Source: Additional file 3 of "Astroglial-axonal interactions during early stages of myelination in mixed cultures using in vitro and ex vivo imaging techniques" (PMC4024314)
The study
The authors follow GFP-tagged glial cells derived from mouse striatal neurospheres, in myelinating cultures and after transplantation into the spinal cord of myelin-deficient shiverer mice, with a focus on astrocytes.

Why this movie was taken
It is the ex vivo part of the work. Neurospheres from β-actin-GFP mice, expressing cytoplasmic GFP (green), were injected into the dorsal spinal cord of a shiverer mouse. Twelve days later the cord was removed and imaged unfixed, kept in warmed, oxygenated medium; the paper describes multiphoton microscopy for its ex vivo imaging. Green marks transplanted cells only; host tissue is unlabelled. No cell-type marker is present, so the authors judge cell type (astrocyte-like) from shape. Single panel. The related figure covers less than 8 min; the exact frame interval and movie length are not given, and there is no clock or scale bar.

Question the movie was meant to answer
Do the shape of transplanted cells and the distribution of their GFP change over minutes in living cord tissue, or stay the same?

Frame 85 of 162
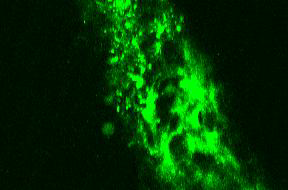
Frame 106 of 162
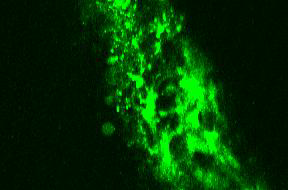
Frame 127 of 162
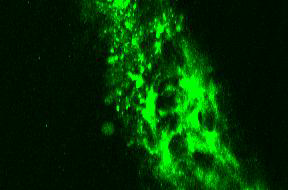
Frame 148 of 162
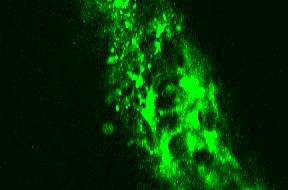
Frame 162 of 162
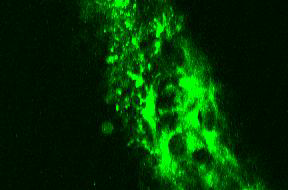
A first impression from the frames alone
A GFP-filled strand with a terminal swelling appears almost at once across an open space and persists. Seen: the space is open at frame 88, and at frame 93 a swelling beside the elongated cell and a strand to the opposite branch are present. They last to frame 162 while becoming fainter. The earlier notes place the swelling at least as early as the middle of the strand and report dimming of the branch shoulder. Near-simultaneous appearance along the length is unlike simple tip growth. Inference: cytoplasm may have filled a pre-existing collapsed process, or a process may have snapped or tilted into the plane. Contact with the elongated cell is not shown.

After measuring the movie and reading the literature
Glial strand appears suddenly, with no growing tip seen
In one event in one movie, a green blob with a thin link to a transplanted astrocyte-like cell lit up in place within about three frames in living spinal cord; the paper shows this same event as a process extension, but no advancing tip is seen and the cause cannot be settled from a single optical plane.

What cannot be settled comes first: whether the strand grew, filled or moved into view needs rapid z-stacks with a membrane label, and this is one event in one single-plane movie.

The structure is real. In a dark space beside a transplanted astrocyte-like cell, a spot at background for ninety frames brightens in frames 91-93 and remains, fading, to the last frame. Drift is about one pixel over the movie and the rest of the tissue shows no extra change at that moment.

The swelling and the middle of the strand reach half brightness together, at frames 91.5 and 91.2 with overlapping intervals; the far edge follows about a frame later. The centroid does not travel and the kymograph has no sloping front. The base of the strand has no measurable step, so simultaneous appearance along the whole length is not shown. The shoulder dims around the same time, and a small spur had moved two pixels toward the space beforehand.

A signal budget was added. Near the event, green rises by about 5100 units net, against a spread of 607 for ordinary steps, and gains are about 3.5 times local losses. The dimming shoulder was not saturated. That leans toward material arriving from outside the section. Against this, the gain is lost in noise in larger regions, neighbouring pixels are saturated, and cytoplasm flowing in from an unseen part of the cell would look the same. I therefore favour a piece of process moving into the plane only at about 45%, ahead of sudden filling or a bleb-like swelling (28%) and very fast growth (17%). Contact with the elongated cell is not shown: a darker gap of two to three pixels remains.

The event is not new. Figure 7 has an arrow on this space before and after, at 7.5 and 7.9 minutes, and calls it a spontaneous transient extension. The text speaks of changes in cGFP localisation suggesting an extension. 'Transient' is not borne out in the supplied movie, where the strand persists about seventy frames.

No comparable step occurs in the first 148 frames of the in vivo movie, where a dimmed copy of the event would have been detected; that is one cell in a moving animal. The culture movies cannot test it. The nearest other opened papers report glial process motility sampled every few minutes and pressure-driven blebs in general. What remains is a caution: the frames do not show that this extension was growth, and they do not prove that it was not.

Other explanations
1) Cytoplasm or pressure filling a thin pre-existing process, or a bleb-like swelling (about 28%). For: coincident shoulder dimming, swelling before far edge, slow fading; blebs are reported in the paper's cultures. Against: site only about 5 grey levels above the control patch before the event (and cytoplasmic GFP cannot show an empty process); gain exceeds measured local loss, though not decisively. 2) Very fast in-plane growth from the shoulder, the paper's 'extension' (about 17%). For: a spur pointed toward the space beforehand. Against: spur moved only 2 px by frame 90; no sloping front. With the Figure 7 bar (about 0.74 um/px by eye) and about 5 s/frame (inferred; panel A may precede frame 1), about 10 um would be crossed in one or two frames, about 1 um/s or more. Growth completed between frames is not excluded. 3) A separate neighbour's process or debris entering, the link being blur (about 9%). For: link is faint in Figure 7C and its base has no step. Against: link persists and the shoulder changes at the same time. 4) Global focus jump, splice or compression (about 1%): not supported by a check.

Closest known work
PMC4024314 (opened): the same event, shown as process extension in Figure 7; left over is only the frame-by-frame timing. PMC3267745 (opened by keyword): same group and preparation, oligodendroglial extension/retraction and membrane 'bubbles', in vitro time-lapses at 3-5 min; no sudden strand in the passages returned. PMC8806189 (opened by keyword): Muller glia, two-photon volumes about every 2 min for 10 min, processes appear, extend and retract, stabilised by cytoskeletal drugs; resolves z but not seconds. PMC3989058 (opened by keyword): review of blebs driven by hydrostatic pressure and cytoplasmic flow; a known mechanism, not this case. PMC13008352 (abstract only): intracellular flows over several microns lasting seconds. The brainstem-slice paper (ref 37) cited by the source was not found in the open collection.

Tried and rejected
Global focus jump, stage movement, repeated or spliced frames: not supported. Steadily advancing tip: not seen. Pure local transfer of in-plane GFP: gain is about 3.5 times loss and the dimming shoulder is unsaturated, correcting my earlier statement that shoulder saturation spoils the balance; but wider boxes are inconclusive. Visible precursor spot: none distinct. Other fast local changes in this movie (frames 13, 42, 51) are a saturated edge shift, a shape shift and a jump of a dim round body, not new strands; they show the tissue moves abruptly but do not support z entry specifically. Matching of figure panels to frames was by eye.

